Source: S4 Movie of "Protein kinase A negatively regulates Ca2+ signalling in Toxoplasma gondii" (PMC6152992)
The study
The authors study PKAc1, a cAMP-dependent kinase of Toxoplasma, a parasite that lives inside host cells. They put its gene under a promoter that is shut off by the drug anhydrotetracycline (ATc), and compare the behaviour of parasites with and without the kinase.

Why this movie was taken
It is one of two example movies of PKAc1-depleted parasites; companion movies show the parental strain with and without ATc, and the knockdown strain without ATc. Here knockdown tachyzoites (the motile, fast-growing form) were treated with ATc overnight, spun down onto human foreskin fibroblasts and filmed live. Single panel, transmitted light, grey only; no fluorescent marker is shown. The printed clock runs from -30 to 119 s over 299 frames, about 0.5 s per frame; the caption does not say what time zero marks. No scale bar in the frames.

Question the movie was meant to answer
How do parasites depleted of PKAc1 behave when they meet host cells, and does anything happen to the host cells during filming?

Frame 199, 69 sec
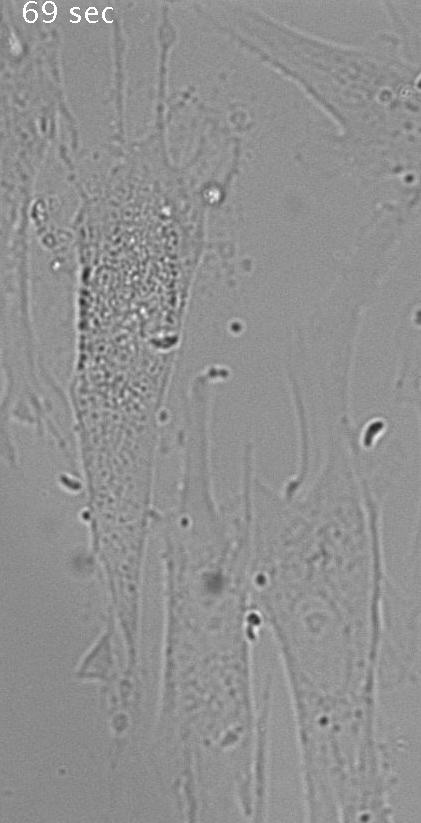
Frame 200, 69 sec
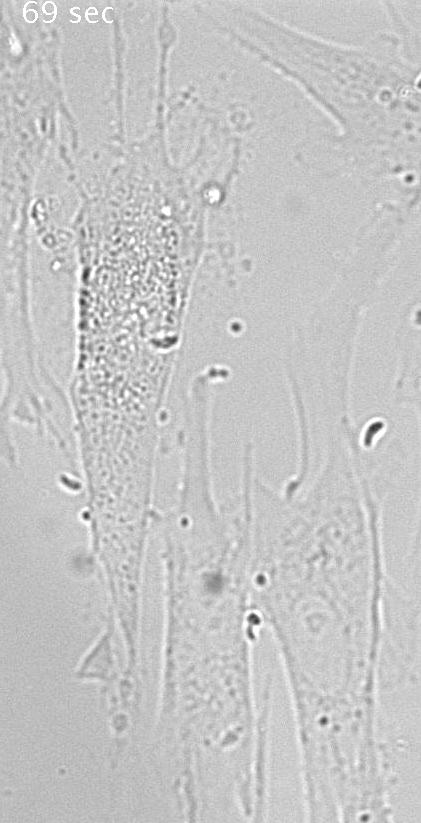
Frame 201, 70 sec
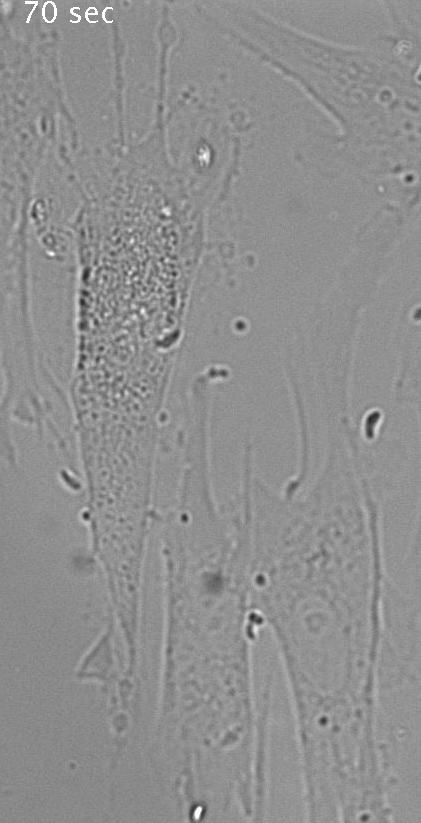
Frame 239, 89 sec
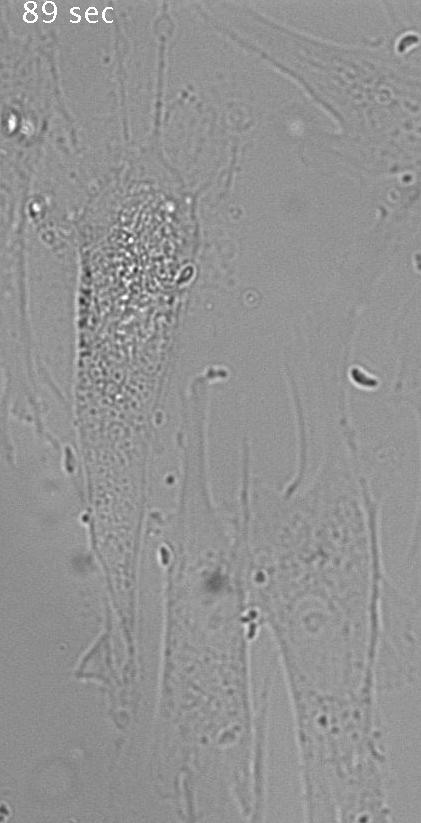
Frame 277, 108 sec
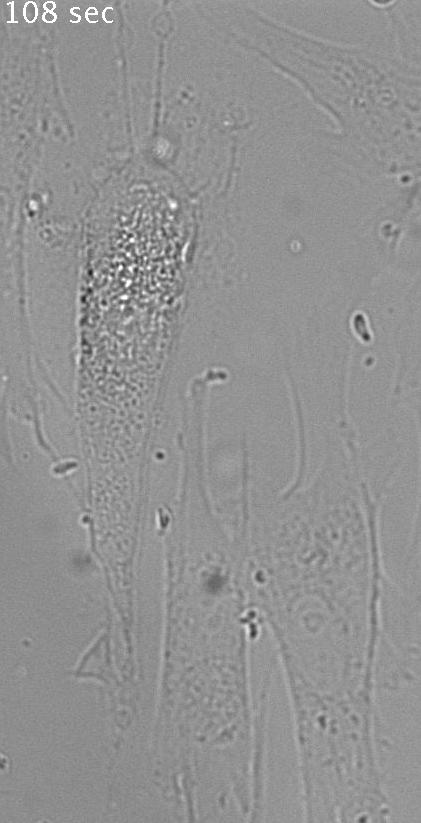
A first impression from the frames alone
Exit may stall part-way for over 20 s: the parasite sits as a teardrop across the host margin, then is released upright and refractile. Seen: after its run along the flank, the parasite stops at about 80-82 s with a broad rounded end outward at the margin and a tapered end among the granules. It keeps this shape through 101 s. At 106 s it is a small compact ring, and at 108-110 s a bright crescent. The earlier notes record the halt and the rise but not the lasting asymmetric shape. Inference: the tapered inner end could be held at a tight opening in the host membrane or cortex, so membrane escape would be a slow step even with the motor active. A tilted crescent lying on top of the cell could also look like a teardrop.

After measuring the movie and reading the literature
A tilted, pausing parasite, not a stuck exit
One parasite moving in or over a collapsing host cell pauses at the cell's edge for about 26 seconds and looks like a teardrop, but it does not stick out past the edge, and a parasite tilted towards the camera elsewhere in the same film looks the same.

What cannot be tested comes first. The film is grey transmitted light with no membrane marker, so whether the parasite is inside or on top of its host, and whether the upper membrane has a hole, is unknown. It is one parasite and one halt.

The first reader saw a parasite stop at the edge of a collapsed fibroblast, keep a teardrop shape for over 20 s, then become a ring and a bright crescent, and suggested exit stalled in a tight opening. The halt is real: frames 219-272, about 26 s, the centre moving under 4 px with drift of at most 1.5 px.

Two counts speak against a half-way exit at the edge. First, in 25 of 25 distinct frames the body reaches no more than 2 px beyond the host margin, traced when the parasite was elsewhere. Against the earlier trace at most 0.6% of it is outside; against the later one, a median of 0.7%, and 16.5% in the worst frame. The same parasite implanted 4 or 6 px further out reads 34% or 52%, so a crossing would have been seen. The outer tip does touch the edge. Second, 22 of 25 frames have no waist; the other three have broken outlines. Drawn necks of 3-6 px were detected. Against me, looser thresholds read waists in most frames; the outline there takes in granules and halo, so I give them no weight, but the result holds at one threshold only.

During the halt the body shortens from 24-25 to about 20 px at constant width, then becomes a ring. I infer tilting. One other parasite, attached to the open surface of the same host before the invasion time zero of Fig 3Ci, makes the same series with no edge nearby. So the shape does not require an opening.

After the halt the parasite does not leave the outline: it moves to the upper pole by the last frame, where Fig 3Ci marks it. The text cites S4 for direct exit, but the Fig 3Ci stills and the S5 caption suggest that two movie numbers were swapped; Fig 3Ci is described as movement within the damaged cell. Figs 4 and 5 plot collapse or egress times and calcium, not this pause.

One of five other movies gives a loose parallel: in S6 a parasite sits as a teardrop beside a retracted host process, after the time the paper calls it extracellular. The other four were only sampled by eye.

Nearest known is the source paper itself. What remains is a short unreported pause, with a shape that tilt explains (about 80%); a hold in the upper membrane is unlikely (about 7%) but untested. Optical sections with a host membrane marker would decide.

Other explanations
1) Exit stalled at a lateral opening: about 4%. For: real halt, fixed angle, tip touching the edge. Against: no body beyond it, no waist at the working threshold, no outward departure. 2) Exit through the upper membrane with the basal end held: about 7%. For: ring then bright crescent suggests a rise. Against: the host thickens too; the same series occurs without exit. Untestable here. 3) Inside, resting against the cortex, or 4) outside, gliding on the surface and pausing: both contained in the main reading, not separable; S6 shows a similar posture in a parasite the paper calls extracellular. 5) False halt by drift or repeated frames: rejected. 6) Identity: the track through the granules before frame 187 was not continuous to me, so that this is the invader is inference from Fig 3Ci. Remaining about 9% for this and unlisted causes.

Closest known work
Nearest, PMC6152992 (opened; the source): renewed movement within the damaged host and PLP-1-dependent re-exit, same movie. Left as new: only the unreported 26 s pause of one parasite. PMC4223073 (passages opened): low pH and PLP1 promote egress and host membrane damage; no stall of one parasite at an edge in what I read. PMC3514314 (passages opened): CDPK3 needed for timely egress; a delay before exit, not at the edge. PMC7522308 (passages opened): perforin-like protein review; Plasmodium gametocytes trapped in red cells without PPLP2, another genus. PMC2563030 (opened; egress passages only, other topic). PMC4711953 and PMC6785269 (word search): nothing on constriction at egress. Constriction at host exit in older microscopy papers is recalled only and was not retrieved, so not tested.

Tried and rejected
A free parasite at right was meant as a real crossing case; it touches its cell edge but is never more than 5% beyond it (frames 77-85, 95-125), so it gave no positive case and implants were used instead. Looser thresholds (-15, -5) merged parasite with granules and halo, giving false waists. A line wrapping outside the parasite in averaged frames merges with its own halo and is not used. A ridge tracker for the margin during the halt locked onto wrong lines below the parasite; margins from parasite-free windows were used, so the margin during the halt is bracketed, not measured. Segmentation after 273 mixes with granules; bright-crescent positions used instead. S6 membrane channel did not show whether its teardrop is covered by host membrane. One script failed on S6 and was rerun.

